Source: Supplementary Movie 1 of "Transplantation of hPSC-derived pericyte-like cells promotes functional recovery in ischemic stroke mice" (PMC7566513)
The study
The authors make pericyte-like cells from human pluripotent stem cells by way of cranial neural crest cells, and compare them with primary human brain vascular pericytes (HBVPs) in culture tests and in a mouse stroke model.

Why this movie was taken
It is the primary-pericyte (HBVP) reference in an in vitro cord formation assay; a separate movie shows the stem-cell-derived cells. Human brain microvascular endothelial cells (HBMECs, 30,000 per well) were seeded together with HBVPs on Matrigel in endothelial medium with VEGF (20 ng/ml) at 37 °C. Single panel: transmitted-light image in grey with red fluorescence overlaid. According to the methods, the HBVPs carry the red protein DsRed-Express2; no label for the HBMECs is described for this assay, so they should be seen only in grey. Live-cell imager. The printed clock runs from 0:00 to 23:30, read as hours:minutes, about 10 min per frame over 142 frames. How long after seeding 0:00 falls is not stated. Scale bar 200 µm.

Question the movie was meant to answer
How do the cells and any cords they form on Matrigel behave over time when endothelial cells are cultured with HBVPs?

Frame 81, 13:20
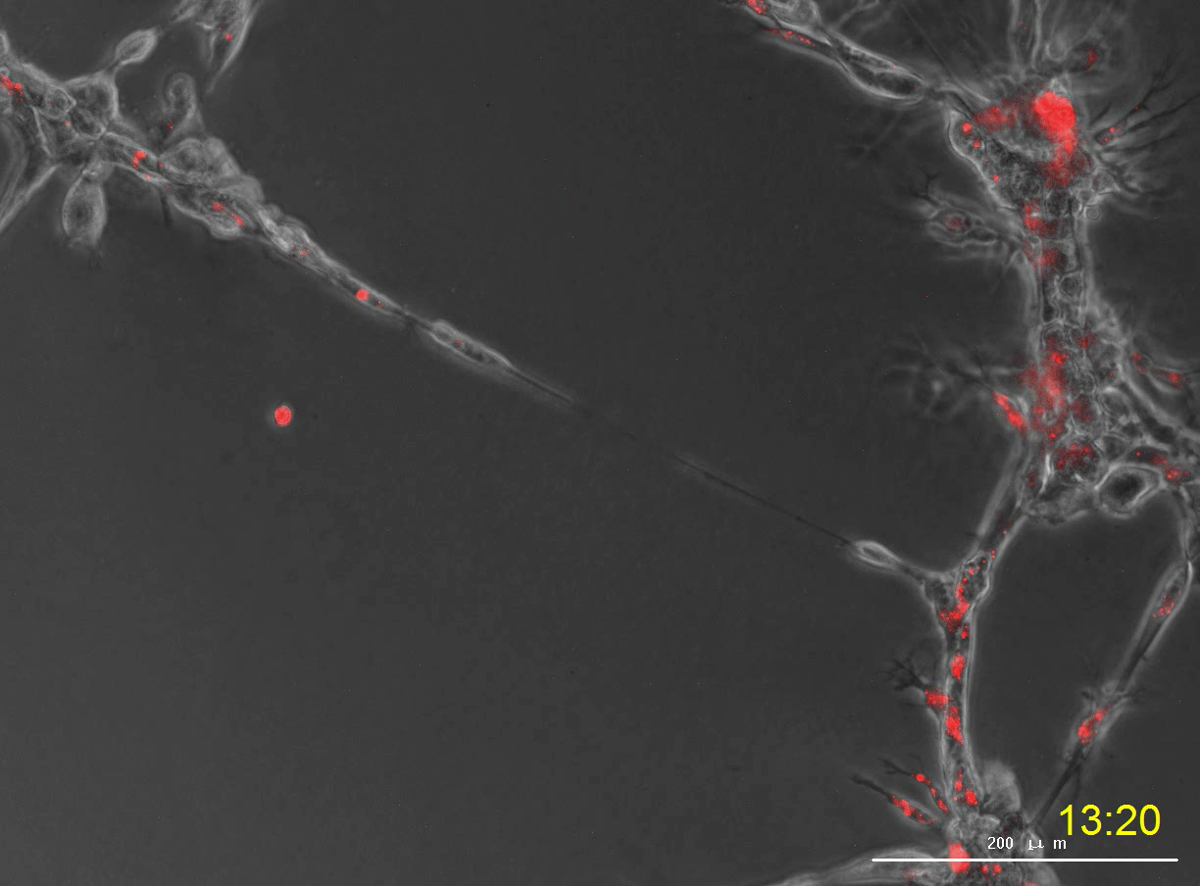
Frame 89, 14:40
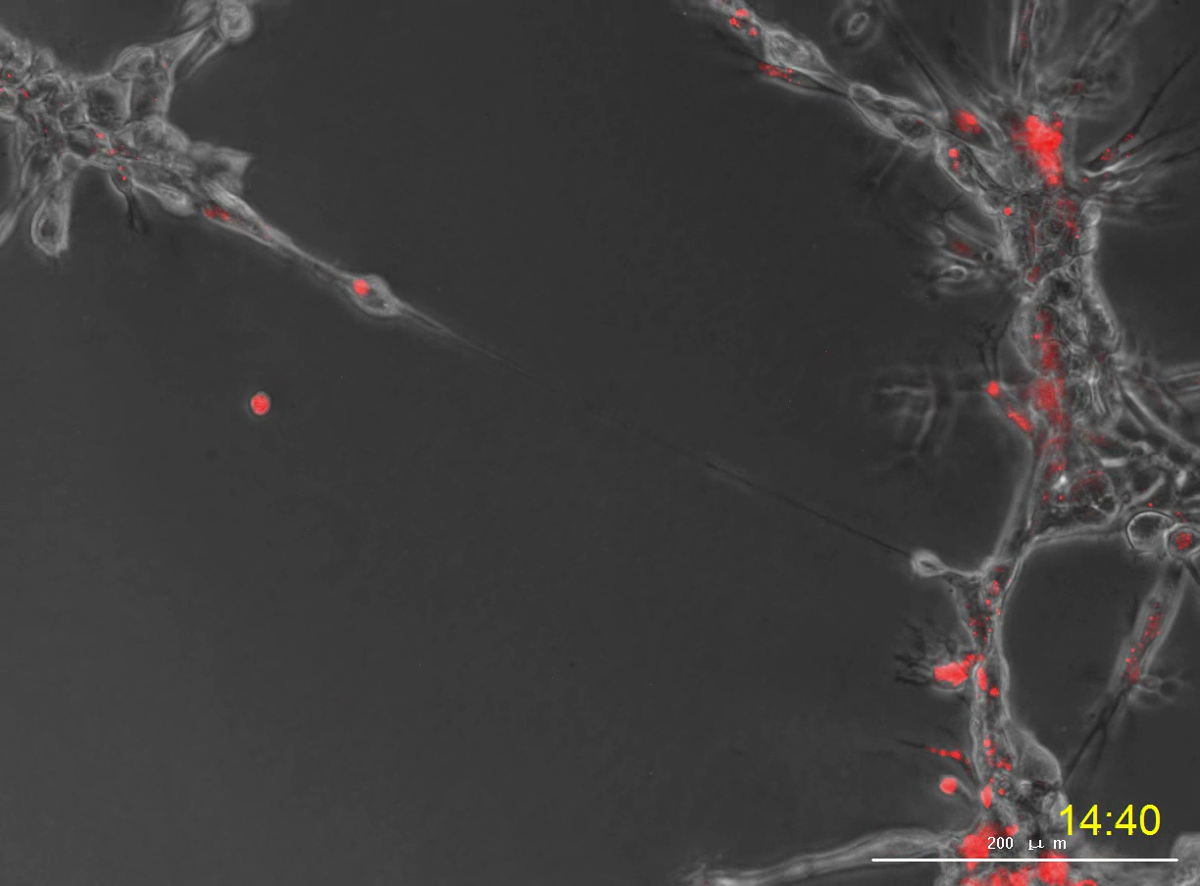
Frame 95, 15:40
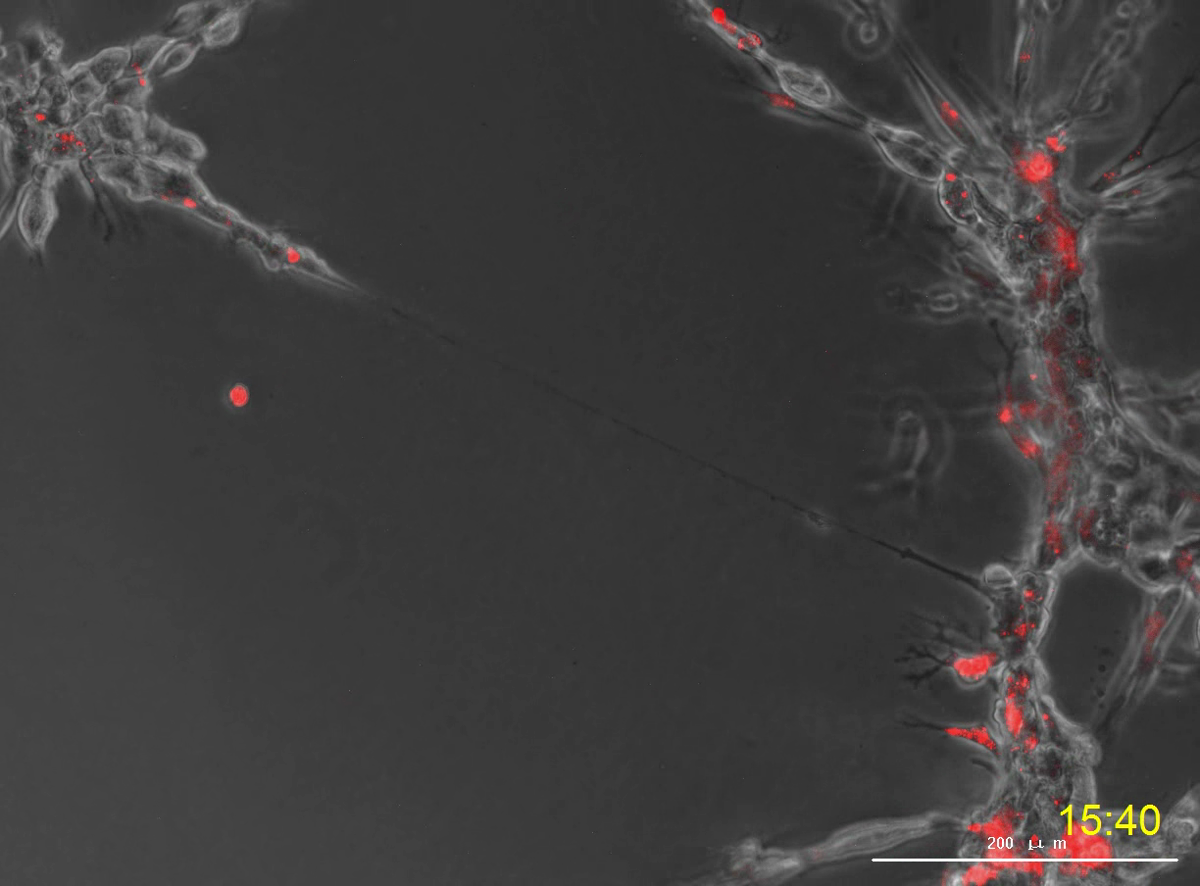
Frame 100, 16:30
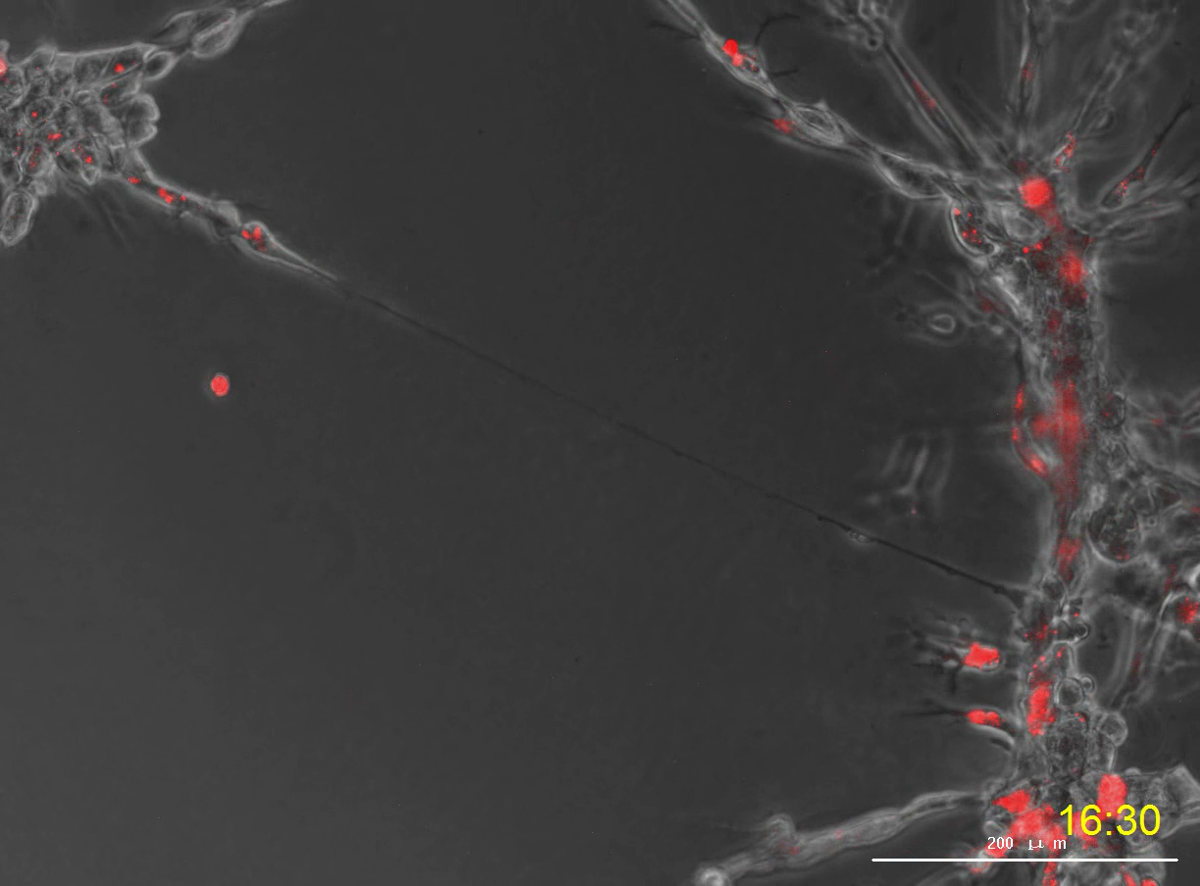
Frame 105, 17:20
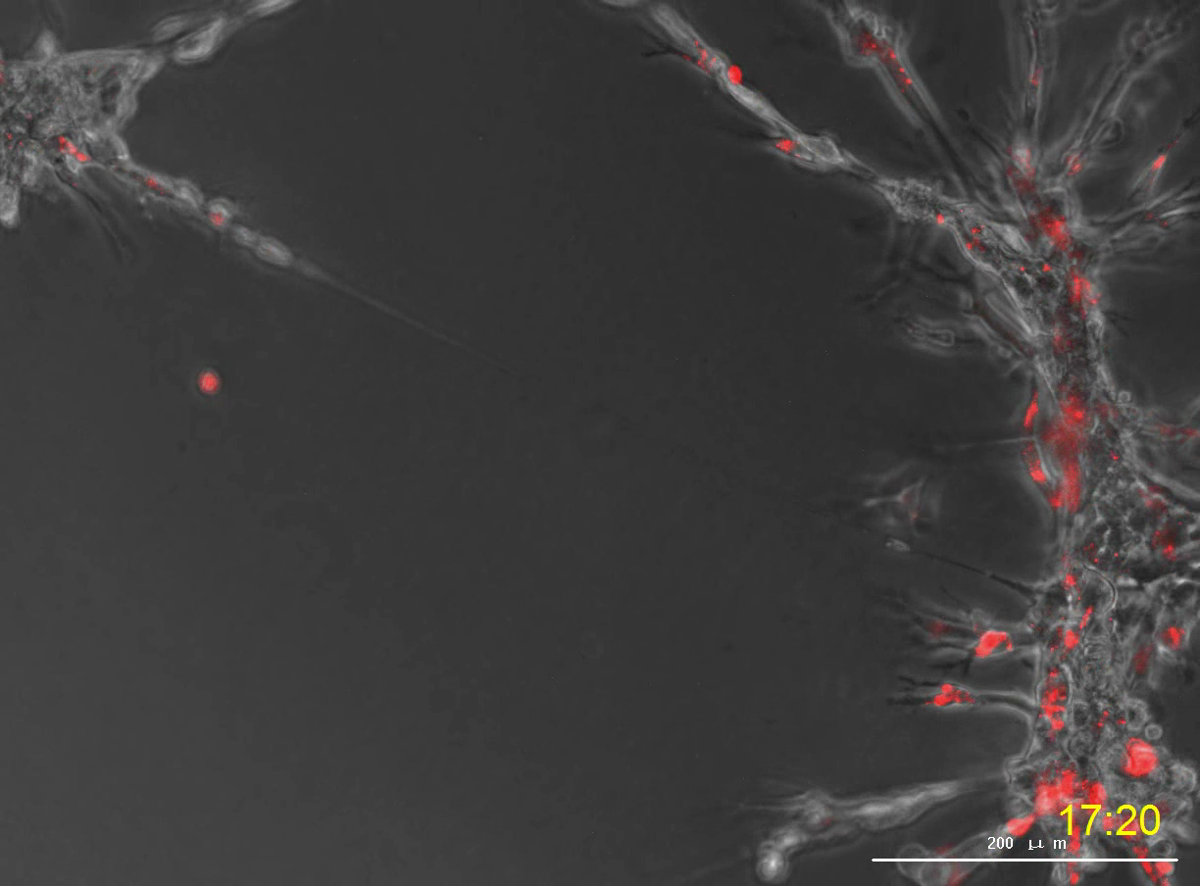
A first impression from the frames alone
Side pericytes hold or advance into the gel against column traction, and one parts from the unlabelled branch behind it. Frames show DsRed-positive cells with dark, branched tips that stay nearly in place while the column retreats. The second one advances outward from about 18:00 and again after 21:40. It is joined to a lobed unlabelled branch at 22:20, then separates while the branch draws back by 23:30. Established knowledge: pericytes normally cling to endothelium. Inference: matrix grip and invasion outcompete endothelial contact here, so a pericyte acts as a transient leader that cannot hold its followers. The identity of the branch cells is unknown.

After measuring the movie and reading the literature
One vessel-support cell leaves a shrinking cord
While a cord of blood-vessel cells shrinks and drags nearby gel inward, one of five tracked red pericyte signals beside it moves outward against that gel and ends up standing apart, and the others do not.

What was not tested comes first. No endothelial label, depth stack or force measurement exists, so contact, leadership and 'matrix grip beats endothelial contact' cannot be judged. The test for generality came out against the broad claim: of five red tracks beside the gap (four or five cells), one moved outward.

That one case is solid as movement. As the cord contracts, a dark speck in the gel beside the cell moves 59 µm toward the column, while the red body moves 88 µm away from it in two bouts, about 16:40-18:40 and 21:00-22:40. The forward process advances too, so this is not only red moving within a fixed cell. Other gel regions move differently, which rules out drift alone. Passive carriage is therefore unlikely. The reference is one speck, faint in a few frames and possibly tugged by the cell itself.

The neighbouring pericyte does not stay in place. It goes toward the column for 3.5 h, then moves along it. It lags the faster column, but the speck is too far from it to say whether it is fixed to its local gel.

At the end the advancing cell stands about 27 µm from the nearest unlabelled cells. The account of the parting needs changing. The cell first had a different unlabelled cell behind it until about 21:00. The branch belonged to a lower sprout, lined up only at 22:00-22:20, and lies at a different focus, so it may never have been attached. Its edge shifts about as much as the gel, so active withdrawal is not shown. It is not the pericyte's own tail, but whether it is endothelial is unknown.

In Movie 2, stem-cell-derived pericytes send similar forked tips into the gel, but the two clear advances both reversed by the end. The HBVP slows after 22:40 and the movie stops 50 min later, so its departure may also be temporary.

The paper plots the collapse of HBVP cords (Fig. 3e-g) and shows that HBVPs contract gels (Fig. 5a-b), but not these cells. Burst-like, endothelium-independent pericyte movement is known (PMC6770602), as is gel invasion by brain pericytes (PMC11219904). What is left is a single instance of known migration in a new setting. I rate it low.

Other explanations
1. Passive carriage by outward gel flow. Test: speck. It moves +90 px while the cell moves -134 px. Under 5% for this cell. Limit: one speck, near the tips, perhaps pulled by them.
2. Drift or focus. Test: opposite motion of gel patches and of cell and speck. Under 5% for the path; focus remains a serious problem for the contact claim.
3. Branch is the HBVP's own tail. The branch was an arm of another sprout from about 19:20. About 5%. Branch is an unlabelled HBVP: no red above background, labelling efficiency unknown, cannot be excluded.
4. Transient leader that loses followers. For: it lies ahead of an unlabelled cell, then of the branch. Against: partners change, the branch arose separately, differs in focus, moves no more than the gel; n = 1. About 15%.
5. Branch rounding or death opens the gap. For: rounded lobes at 22:20-23:30. About 20%, may coexist.
6. Ordinary out-and-back probing. For: both advancing Movie 2 tracks reversed and this cell slows after 22:40 (848 to 844 px). About 35%; the movie ends too soon.

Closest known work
Nearest, PMC6770602 (passages opened): live aortic-ring tracking; pericytes move in bursts, independently of endothelial cells. Same: stop-and-go independent motion. Differs: mouse, collagen, cells stay on growing sprouts.
PMC11219904 (passages opened): human brain vascular pericytes invade 3D collagen toward endothelial factors. Same cell type; differs in recruitment to tubes.
PMC5520106 (passages opened): Tie2-silenced pericytes are pro-migratory; no parting described in passages read.
PMC5725907 (passages opened): brain pericytes coat sprouts in fibrin; coverage, not escape.
PMC8375131 (passages opened): fibroblast-led tumour invasion, analogue of the leader idea.
PMC9409369 (abstract only): pericyte detachment and mobilisation in angiogenesis.
Left as new: only that, in a contracting Matrigel cord, 1 of 5 tracked signals moves outward against measured inward gel motion.

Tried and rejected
Patch-based gel tracking beside the branches gave poor correlations (down to 0.22-0.24) and starting points that reversed direction late; not used. The static control in a check missed the scale bar; a check confirms it is fixed. The isolated-cell counter missed plainly separate Movie 2 cells; counts discarded. Focus gradients are confounded by cell edges. Movie 2 tracks 0, 1, 4 and 5 hop between cells or stay at the hub and are not used as evidence of migration. My first version said Movie 2 shows the same behaviour and that the first side cell was anchored to the gel; a check and the speck's distance do not support either so firmly, and both are narrowed.

